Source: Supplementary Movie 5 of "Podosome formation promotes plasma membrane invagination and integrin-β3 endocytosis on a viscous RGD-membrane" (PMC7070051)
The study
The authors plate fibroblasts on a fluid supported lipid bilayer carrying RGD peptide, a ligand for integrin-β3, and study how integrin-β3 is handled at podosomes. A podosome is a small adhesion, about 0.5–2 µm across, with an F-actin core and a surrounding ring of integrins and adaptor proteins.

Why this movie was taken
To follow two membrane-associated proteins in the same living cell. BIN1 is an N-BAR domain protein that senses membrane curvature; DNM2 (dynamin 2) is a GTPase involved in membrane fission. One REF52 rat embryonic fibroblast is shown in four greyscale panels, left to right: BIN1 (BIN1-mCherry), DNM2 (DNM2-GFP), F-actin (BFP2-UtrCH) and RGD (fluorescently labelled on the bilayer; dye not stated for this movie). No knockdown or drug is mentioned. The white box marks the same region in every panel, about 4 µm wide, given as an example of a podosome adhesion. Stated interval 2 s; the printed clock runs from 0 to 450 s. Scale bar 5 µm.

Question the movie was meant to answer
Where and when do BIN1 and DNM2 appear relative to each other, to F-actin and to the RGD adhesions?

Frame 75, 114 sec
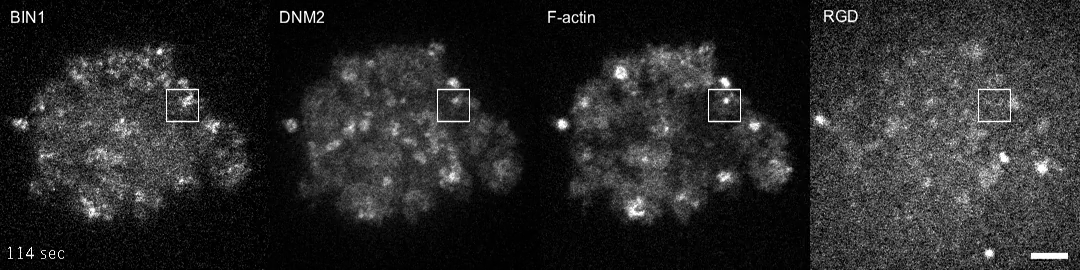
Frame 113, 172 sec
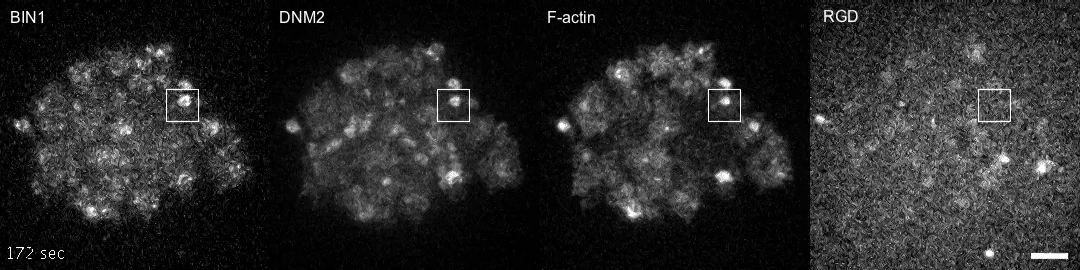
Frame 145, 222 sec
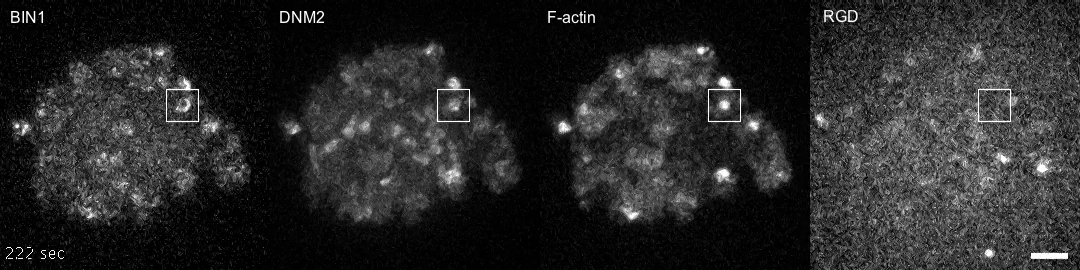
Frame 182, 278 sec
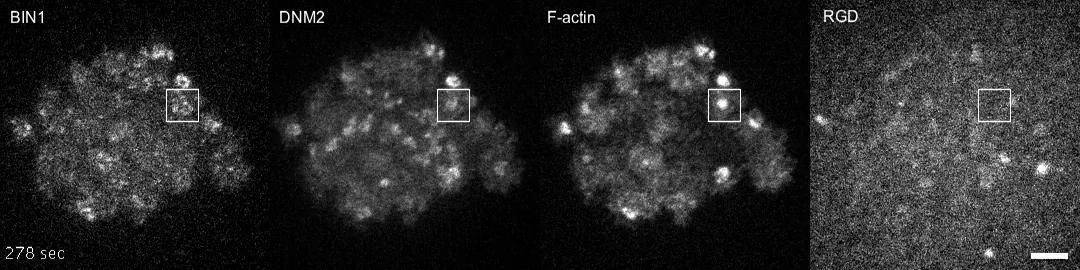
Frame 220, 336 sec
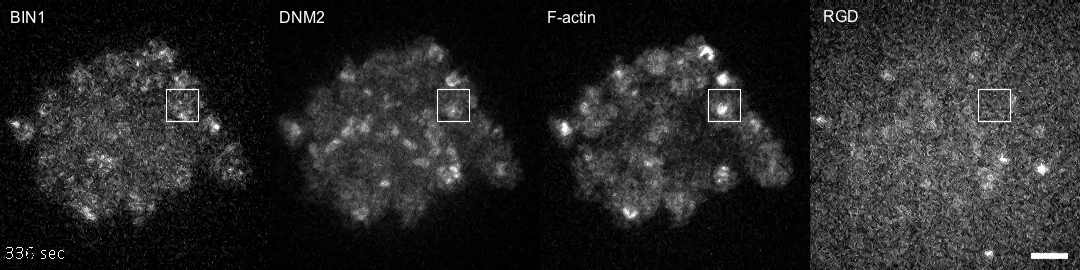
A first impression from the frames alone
BIN1 changes from a filled spot on the core to a widening ring and then to puncta, while the actin core stays compact. In the box BIN1 is a compact spot at frames 101-118. It opens into an incomplete ring by frames 134-145 and is scattered puncta by frames 160-182, yet F-actin remains one bright focus throughout. The notch podosome shows a clear BIN1 ring later (frames 168-182), and its core also outlasts the ring. BIN1 layout therefore seems to report a stage of the podosome that actin brightness does not. As a curvature-binding protein, BIN1 may follow the neck or flank of a membrane dome raised by the core and let go once that membrane flattens or is cut. Other readings are exclusion by a denser core, or an early ring too small to resolve.

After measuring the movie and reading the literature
BIN1 patch opens into ring at podosomes
At four measured podosomes in two cells, the membrane-bending protein BIN1 changed from a compact patch to a wider ring as the actin core grew, and in the boxed one it broke up while the core remained, a sequence the source paper already plots for that very podosome.

A podosome pushes an actin core at the substrate, bordered by adhesion proteins and folded membrane. The first reader saw BIN1, which binds curved membrane, go from filled spot to widening ring to puncta over a constant core.

First, what the evidence lacks. Nothing here images membrane shape or scission, so the cause is untested. The test of whether the early spot is just a small ring worked in one podosome of four: in the Movie 5 box a ring beats a disc from 150 s, but in the notch the two are undecided or the disc wins until late, and in Movie 4 they barely differ.

What is seen is solid. All four podosomes I measured, in two cells and picked for visible rings, go from patch to ring; a right-hand site in Movie 5 shows none. In the box, peak BIN1 moves from the centre at 140 s to 0.74 µm at 228 s and its centre drops to 55% of the rim. BIN1 peaks near 172 s and is mostly gone by 252 s, while actin rises to about 312 s. Loss of BIN1 over a lasting core is seen in two of the four, both in Movie 5. Neighbours change at different times in the same frames, so a global focus shift is excluded.

The reader's constant core is wrong: the box core widens from 0.39 to 0.69 µm as the ring opens. 'Filled' is doubtful in the box, where bright pixels clip, but may be true elsewhere: the notch core is already 0.70 µm in half-width with no hole in BIN1, and the Movie 4 box stays filled at 0.59 µm. I therefore withdraw the claim that optics alone explain the patch. In the notch and the Movie 4 box the hole opens roughly as RGD under the core is lost, which fits core contact displacing BIN1; in the Movie 5 box RGD was low already.

BIN1 leaving because membrane flattens is disfavoured, since RGD depletion outlasts it. 

The paper already plots most of this: Fig. 6b is this box, Fig. 5e the Movie 4 podosome, Fig. 6c an early BIN1 peak in 18 podosomes, Fig. 7 BIN1 released beside a lasting core. Its text and Supplementary Figs 7, 9 and 10 do not describe the layout change. Bin2 also rings cores. What remains new is a late outward shift of BIN1 in one podosome of four.

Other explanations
1. A real filled patch under the core, opened later by exclusion or by core contact: about 40% (raised from 15%). For: notch and Movie 4 box stay filled at actin half-widths of 0.59-0.70 µm that should show a hole; disc fits as well or better there. Against: box ring fits from 150 s; off-centre early BIN1 blurs an actin-centred profile; clipped actin inflates notch width. Not excluded.
2. Focus or core height: about 5%. Neighbours change at different times in the same frames (box about 190-230 s, notch about 225-330 s). Local height change not excluded.
3. Clipping: contributes in the Movie 5 box; cannot explain the Movie 4 box (1% or less).
4. Bleaching causing early BIN1 loss: under 5%; cell-interior level falls 88 to 70, and ratios still peak at 172 s. The authors also bleach-corrected the movies.
5. Plain membrane geometry rather than curvature sensing: open. A membrane marker also encircles actin in the paper; no marker is in this movie.

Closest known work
Nearest: PMC7070051 (source, opened). Same podosome in Fig. 6b, same sequence in Fig. 5e, early BIN1 peak in Fig. 6c, release in Fig. 7iv. Left as new: only the measured ring radius, the patchy break-up and the late outward shift.
PMC3527510 (Bin2, opened in passages): related N-BAR protein rings the podosome core via its N-BAR domain, imaged live; the passages read do not give patch-to-ring timing.
PMC5070766 (PSTPIP1/2, opened in passages): F-BAR proteins mark podosome stages by arrival, PSTPIP1 during disassembly; not by layout.
PMC3857171 (dynamin in invadosomes, opened in passages): dynamin 2 in expanding many-core rosettes, a different scale.
PMC11082164 (BIN1 in filopodia, abstract only): BIN1 bundles actin, a possible basis for a real early patch.

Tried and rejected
Global focus change rejected. 68 duplicate frames removed, clock consistent. Clipping as sole cause rejected by Movie 4 box. Ring against disc: ring in Movie 5 box from 150 s; notch undecided or disc until after 250 s; Movie 4 nearly equal, so my general claim of an unresolved early ring is withdrawn. Blur from RGD spot: sigma 0.40 µm, nearly clipped, upper bound only; a wider blur than the assumed 0.27 µm would make early shapes still harder to tell apart. Puncta persistence: controls failed. DNM2 bleed-through: 0.25 subtraction is arbitrary and cannot settle it.

